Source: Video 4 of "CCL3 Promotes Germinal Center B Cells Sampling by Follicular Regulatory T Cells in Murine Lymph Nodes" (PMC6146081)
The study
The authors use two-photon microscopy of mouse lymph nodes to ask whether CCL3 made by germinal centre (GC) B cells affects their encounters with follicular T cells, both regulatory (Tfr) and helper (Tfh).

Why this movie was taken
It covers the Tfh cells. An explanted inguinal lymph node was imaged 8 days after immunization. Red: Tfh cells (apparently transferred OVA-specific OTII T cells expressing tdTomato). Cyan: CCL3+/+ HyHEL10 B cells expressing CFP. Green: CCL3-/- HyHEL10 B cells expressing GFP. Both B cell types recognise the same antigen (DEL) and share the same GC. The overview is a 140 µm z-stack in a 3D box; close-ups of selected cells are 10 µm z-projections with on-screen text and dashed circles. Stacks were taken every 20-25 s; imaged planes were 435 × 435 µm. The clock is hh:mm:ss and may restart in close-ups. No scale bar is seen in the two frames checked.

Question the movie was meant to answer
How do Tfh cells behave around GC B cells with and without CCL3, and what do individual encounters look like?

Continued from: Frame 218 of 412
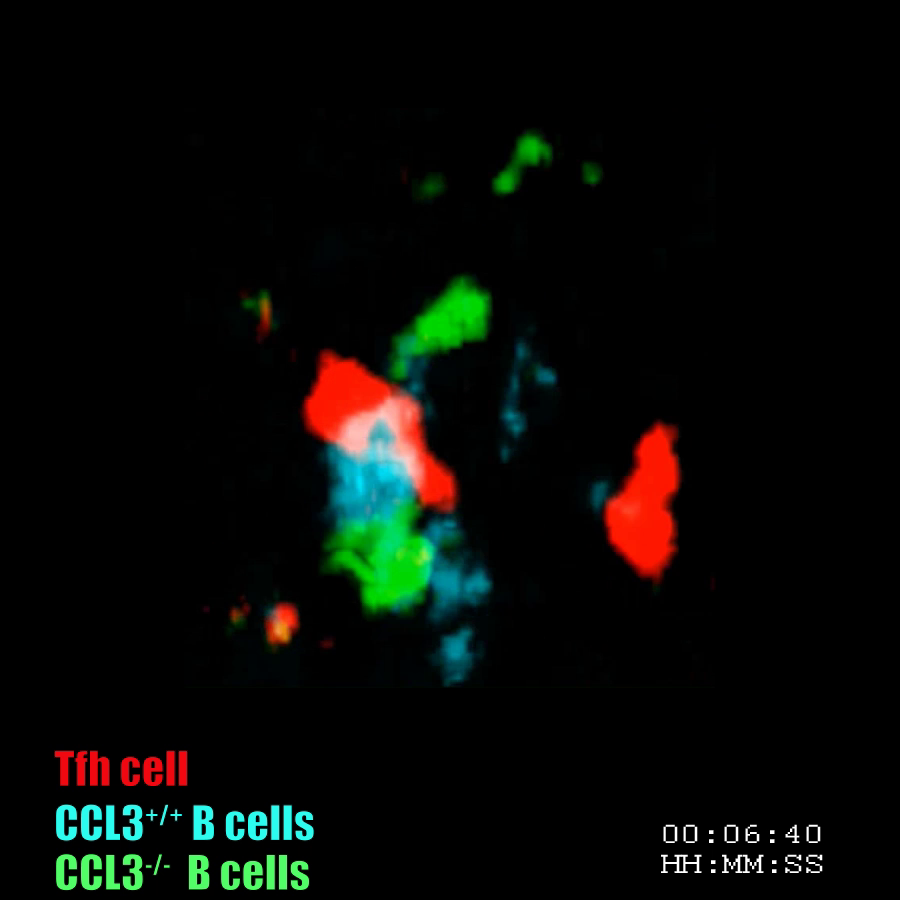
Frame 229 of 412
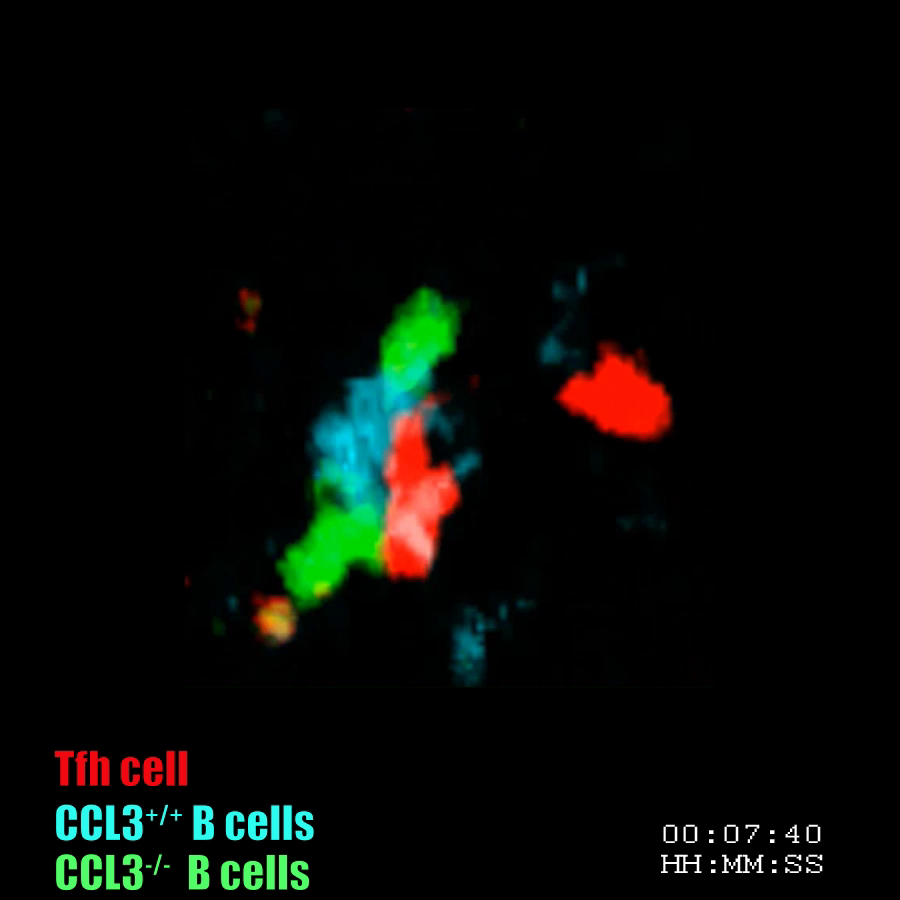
The Tfh cell crawls around its CCL3+/+ partner without clearly leaving it. The arm along the B cell's flank was its route: by 7:00 most of the body has flowed into it, leaving a small lobe over the B cell's end, and by 7:20 that lobe is gone and the whole cell lies along the lower flank. Actin-driven advance with rear contraction, while adhesions are made and released, would produce this. It supports a mobile junction over an arrested synapse, although the clear overlap with this partner has narrowed.

The move brings the Tfh cell against the lower CCL3-/- B cell, with edge overlap at 7:20 that mostly fades by 7:40 though they still abut. My earlier "loses the CCL3-/- one" therefore did not end its contact with mutant cells. Its remaining overlap with CCL3+/+ signal, in its lower body, may come from another wild-type B cell seen there earlier, so it could be shifting partners. A second mutant meets the wild-type cell's far end, suggesting crowding more than selective attraction.

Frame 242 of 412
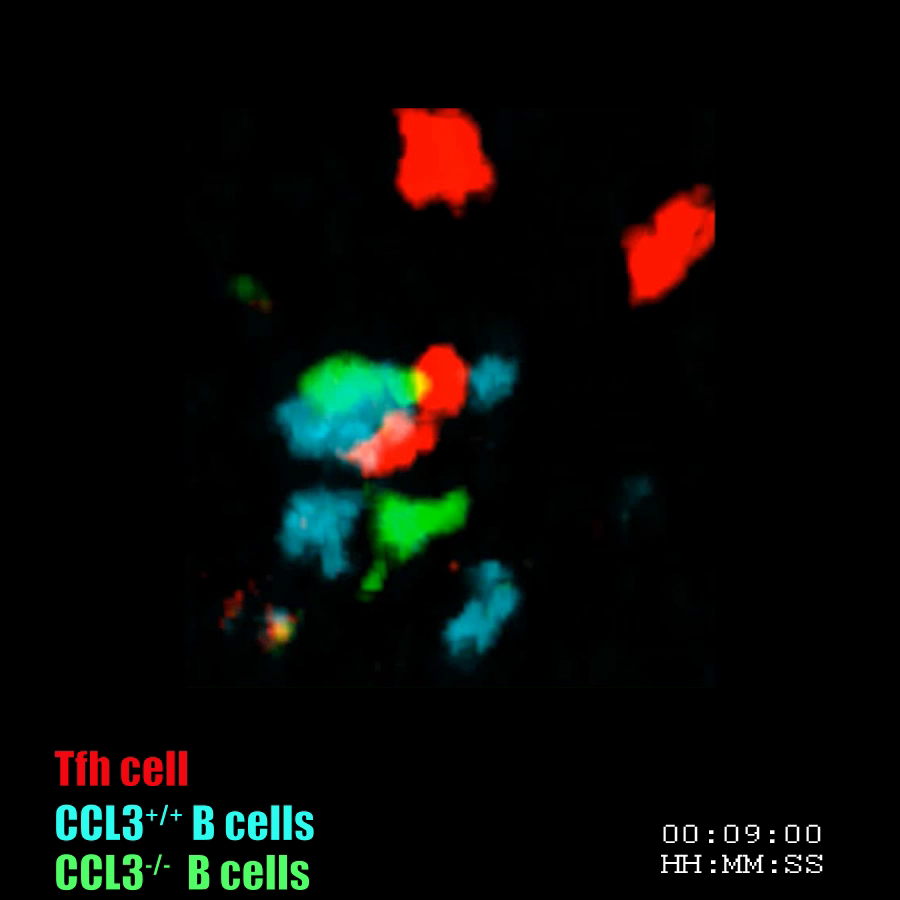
The Tfh cell keeps its junction with the first CCL3+/+ B cell while its free end probes CCL3-/- neighbours on both sides. At 8:00 its lower tip hooks onto the lower mutant. By 8:20 that overlap is gone, the body has shortened against the wild-type cell, and a thin process overlaps the upper mutant. Contraction at one end and actin-driven protrusion at the other, around a held adhesion, would do this. So the partner shift I raised last time did not happen: at 9:00 the lower wild-type B cell lies apart, while Tfh signal still overlaps the original one.

By 9:00 the process has swollen into a round lobe at the mutant's edge, joined to the body by a narrow bridge. This could be one cell with two contacts, or a second Tfh cell entering the slice. The mutant has moved over the wild-type cell, so some overlap may be stacking. Of two bystander Tfh cells, one brushes faint wild-type signal and leaves; the other approaches without joining.

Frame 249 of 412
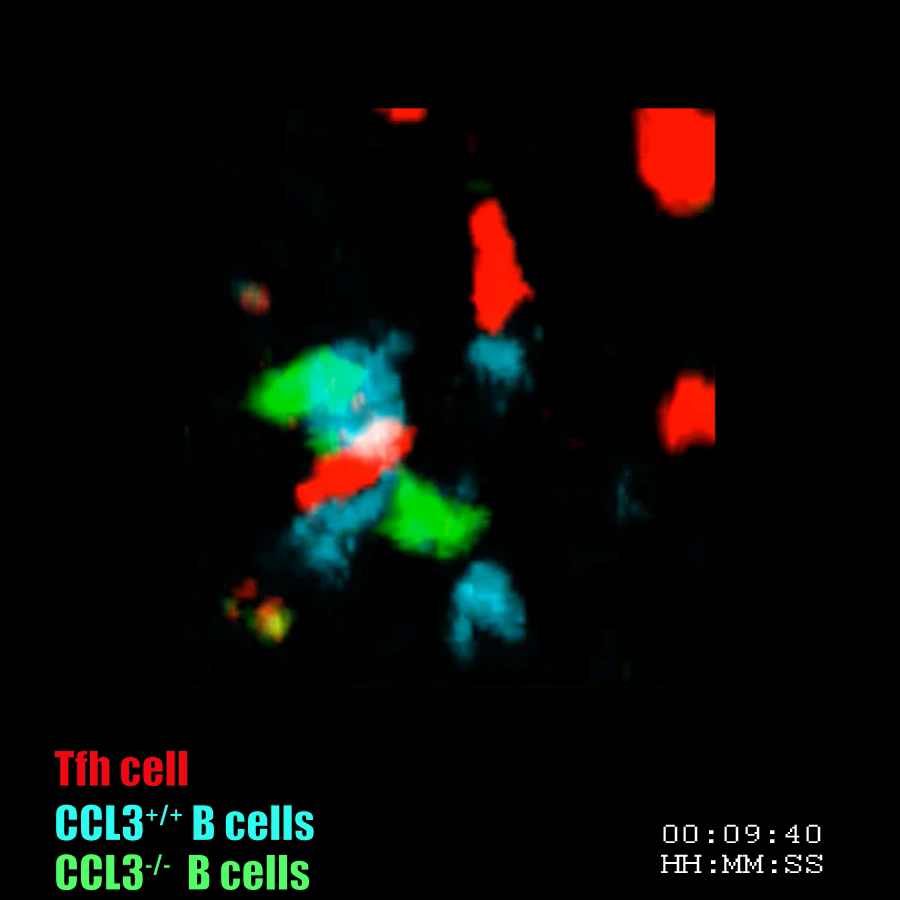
The Tfh cell gathers its body back onto the junction with its CCL3+/+ partner and reverses direction. The round lobe at the upper CCL3-/- B cell is gone by 9:20, leaving a tapered process on that side of the body, while overlap with the wild-type cell broadens. This favours one cell retracting a probing protrusion over a second Tfh cell in the slice, though a cell leaving the slice remains possible. Myosin-driven contraction towards a held adhesion would do this within one stack.

By 9:40 the Tfh cell has stretched the opposite way, still overlapping its partner at one end and lying along the lower wild-type B cell, which has moved close again. The upper mutant's main body has shifted away, but mutant signal remains beside the junction and the lower mutant sits nearby, so exploration still spans both genotypes.

A bystander Tfh cell narrows as it crawls in and reaches another, fainter CCL3+/+ B cell, tip first; whether it engages is not yet clear.

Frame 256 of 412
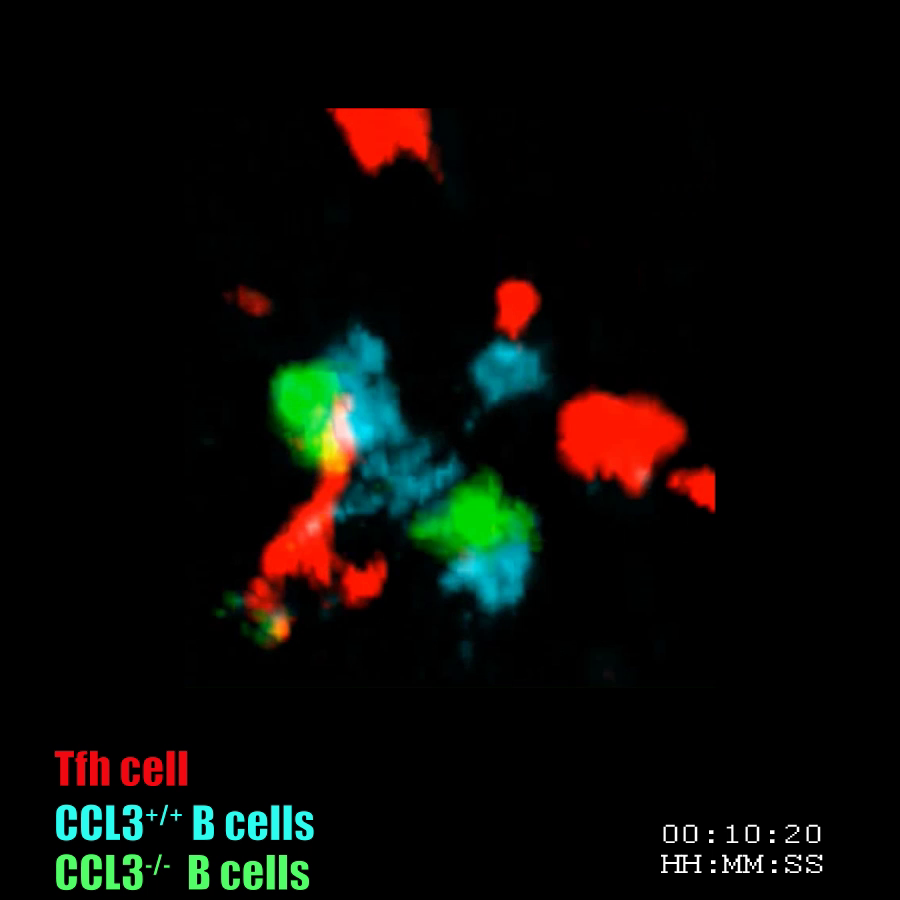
The Tfh cell crawls away from the B cell pair but stays tied to it by a drawn-out tether. By 10:00 its body has moved out beyond the junction, leaving a thin process along the CCL3+/+ partner's flank; by 10:20 the body has forked and the process still reaches the pair. Actin-driven advance against an adhesion that has not released, probably at the uropod (the trailing end), would stretch a T cell like this. It could precede detachment, or the cell could contract back as it did earlier.

The tether overlaps both the wild-type cell and the upper CCL3-/- B cell, so I cannot tell which one holds it; overlap with the original partner is now only a narrow strip. Pale signal in the Tfh body at 10:00 probably marks the lower wild-type cell.

The bystander Tfh cell curls against its fainter CCL3+/+ B cell, then keeps only a narrow tip there at 10:20. It has touched for about 40 seconds, without broad engagement, though its shrinking profile may mean that it is leaving the slice.

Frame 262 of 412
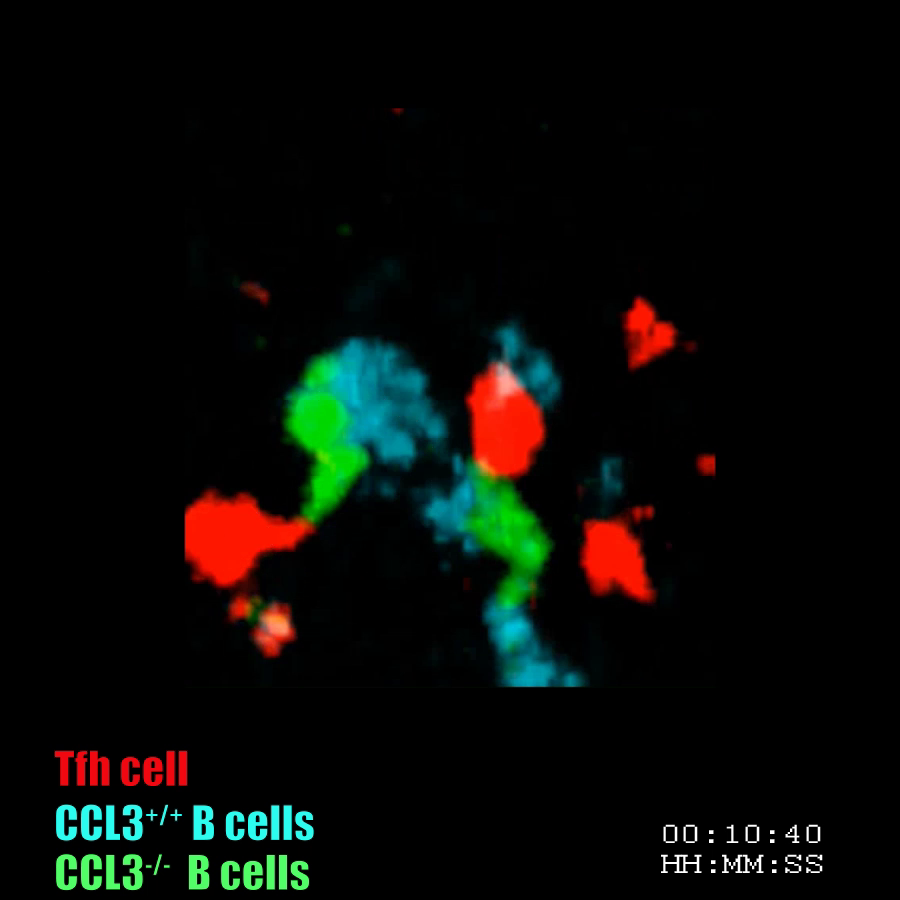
The featured Tfh cell finally lets go of its CCL3+/+ partner, ending a contact of nearly eleven minutes. Its body moves farther out, first leaving a narrow tail at the junction between the wild-type B cell and the upper CCL3-/- B cell, where at 10:40 it still touches the wild-type cell's edge. In the next stack, still stamped 10:40 but presumably 20 seconds later, a clear gap separates the tail from the wild-type cell, and its tip meets a process drawn out from the mutant. The last link therefore appears to be with a cell lacking CCL3. Adhesion pulling on the mutant's membrane could draw it out like this, but so could the B cell crawling after the Tfh cell, or a second mutant entering the slice.

Meanwhile, a larger Tfh cell crawls in, then turns to bridge the fainter CCL3+/+ B cell and the lower CCL3-/- cell, with small overlaps at both ends. The earlier bystander has shrunk to a spot over that wild-type cell and is no longer distinct, so the wild-type overlap may include its remnant.

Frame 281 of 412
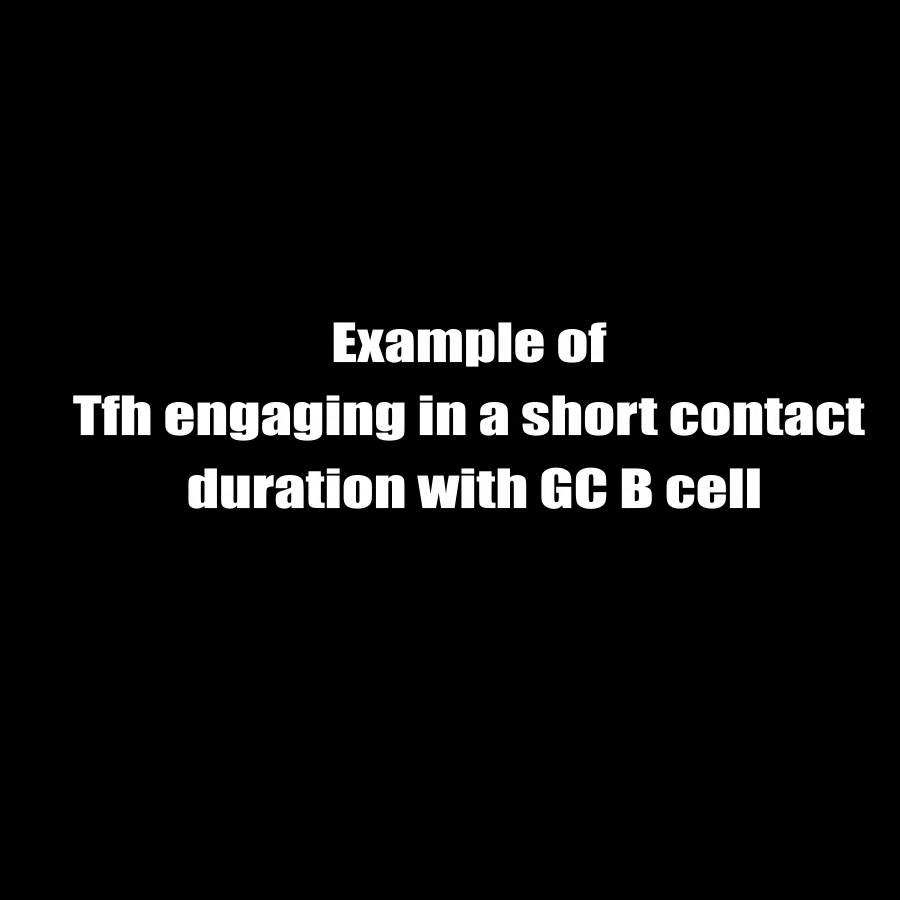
The cells do not move further here: the authors hold the 10:40 moment and mark it as the break of contact. Their circle takes in the gap between the Tfh cell's tail and the CCL3+/+ B cell, which supports my reading that this pair has separated after nearly eleven minutes, more than twice the five minutes the authors use to divide long from short contacts. The tail tip still meets the process drawn out from the CCL3-/- cell, so the Tfh cell leaves its chosen partner without clearly becoming free of B cells.

A short contact comes next, with the partner's genotype unstated. In other work, Tfh contacts with germinal centre B cells are broad but transient, yet they raise T cell calcium and bring CD40L quickly to the surface (PMC6099157), so short need not mean unproductive. Early release could reflect little displayed peptide, weak adhesion or simple scanning. One example of each kind cannot show whether CCL3 changes contact duration.

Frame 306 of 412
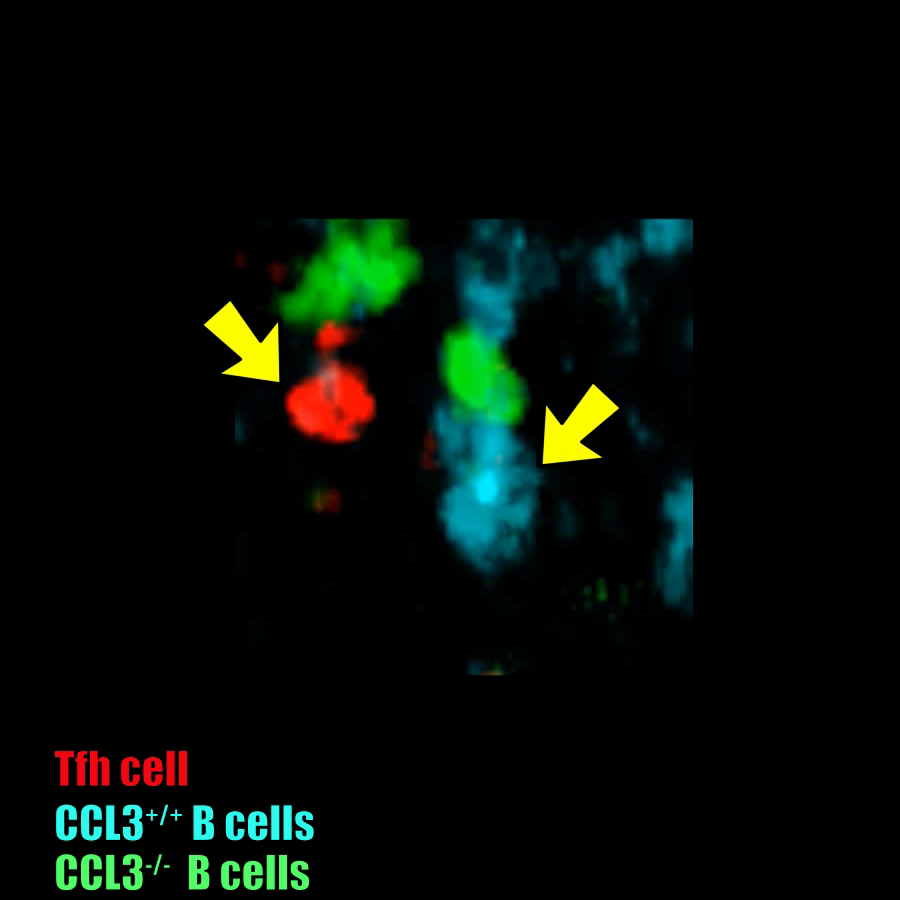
The second example begins with the Tfh cell still apart from its marked B cell, which makes CCL3. This supplies the genotype missing from my last note. With both chosen partners wild-type, CCL3 genotype alone cannot explain why one contact lasts and the other is short; displayed peptide, adhesion or the Tfh cell's own state could differ.

The Tfh cell is mostly rounded, with a small knob reaching toward a CCL3-/- B cell or cluster, and lies less than its own width from the wild-type cell. The knob could be a probing protrusion or a trailing uropod, so direction of travel is unknown. It nearly meets the mutant signal without clear overlap, so nearness to a B cell again does not establish engagement.

Another CCL3-/- B cell abuts or overlies the wild-type signal, which may include more than one cell. A faint Tfh-channel fragment beside it could be a cell edge entering the slice or debris; it is not evidence of contact.

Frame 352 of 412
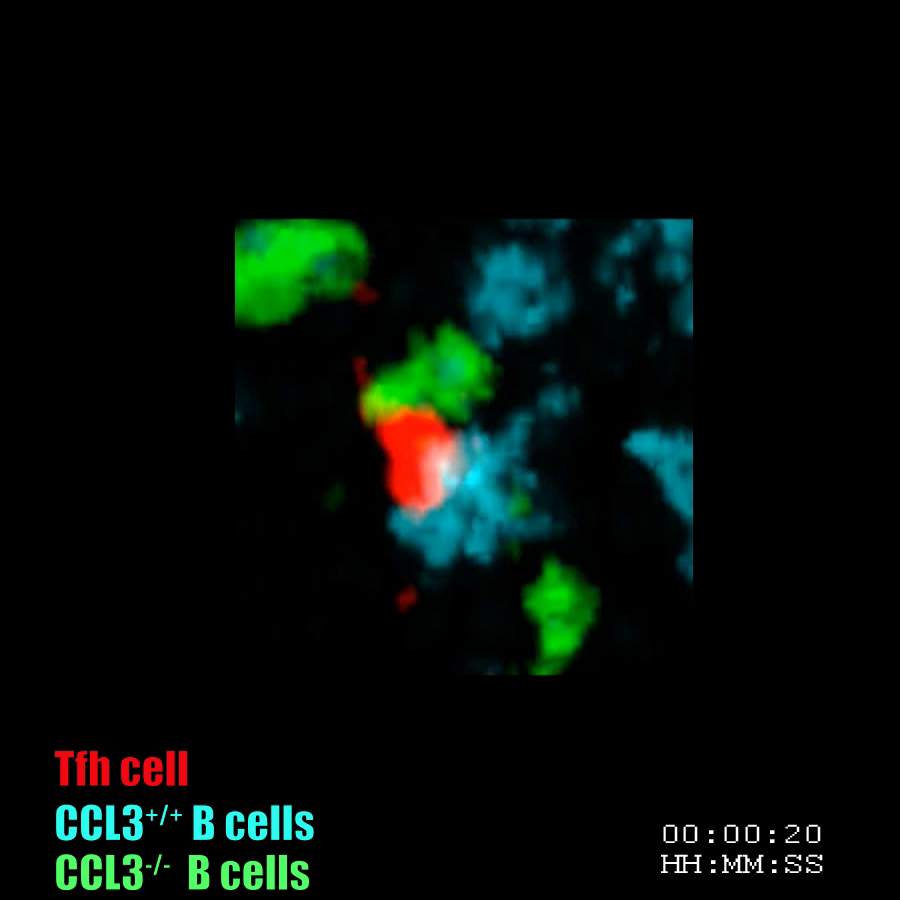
The Tfh cell crawls to the CCL3+/+ B cell and quickly broadens its contact. From its rounded shape it stretches out, and at time zero a leading lobe, joined to the body by a narrow waist, just touches the B cell. A thin tail still points back to the CCL3-/- cluster, so the earlier knob was probably the trailing uropod. Actin-driven protrusion followed by contraction of the rear would explain how, 20 seconds later, most of the body has gathered into a compact form against the B cell, which curves around it.

The overlap is now broad, much like the early spreading in the long example, so a vigorous start does not predict a lasting contact. Some may be stacking, since a pale streak lay inside the Tfh cell before they met.

The adjacent CCL3-/- B cell has stretched over the Tfh cell's rear, with overlap there too. Again one Tfh cell seems to touch both genotypes, so selective attraction by CCL3 is not evident.

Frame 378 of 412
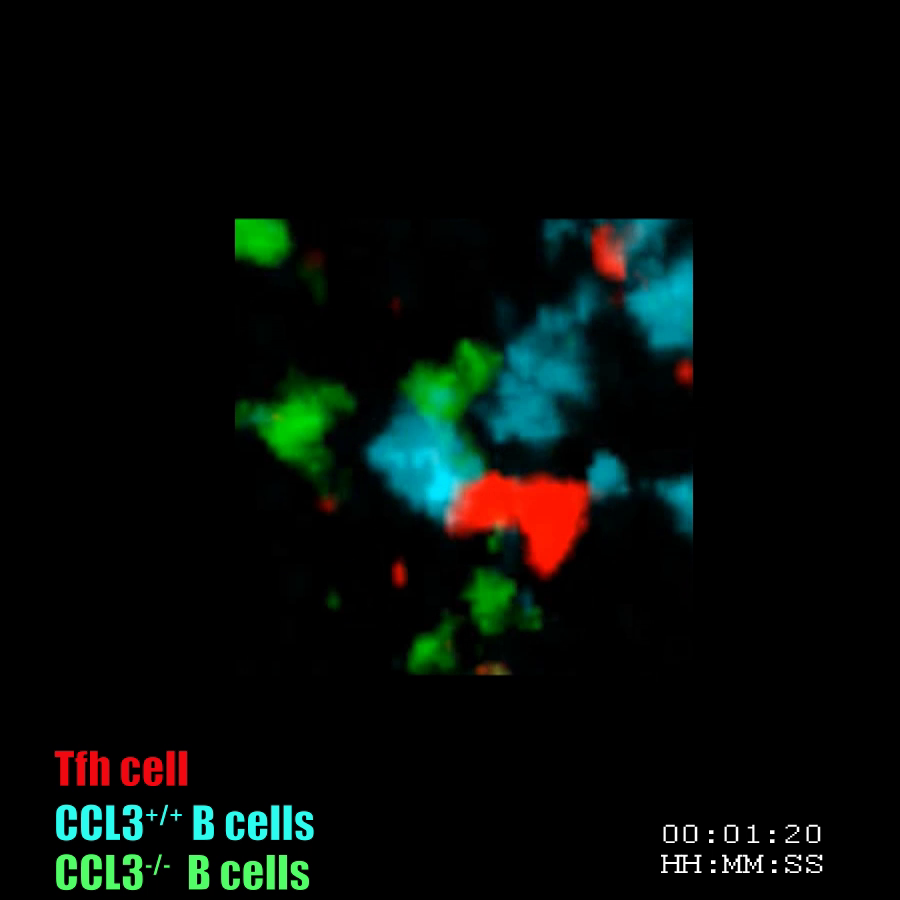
The Tfh cell crawls across its CCL3+/+ partner and is already close to leaving, 80 seconds after first touch. At 0:40 its body lies over much of the B cell, with overlap at its widest, probably including one cell stacked on the other. By 1:00 it has passed to the far side, lying obliquely along the B cell's flank with a forked front; by 1:20 only its rear end overlaps the B cell, while a broad front points away. Actin-driven advance that outpaces adhesion would do this, so it looks like scanning. The long pair also paused and thinned early, but there the Tfh cell came back.

A small spot of Tfh signal over the B cell at 1:00 is gone by 1:20; a trailing tail is likelier than transferred membrane.

The CCL3-/- overlap at the Tfh cell's rear is gone by 0:40, so that touch was fleeting. This mutant then meets the wild-type B cell as the Tfh cell moves off, again suggesting crowding. The Tfh front now nears another small CCL3+/+ profile without clear overlap.

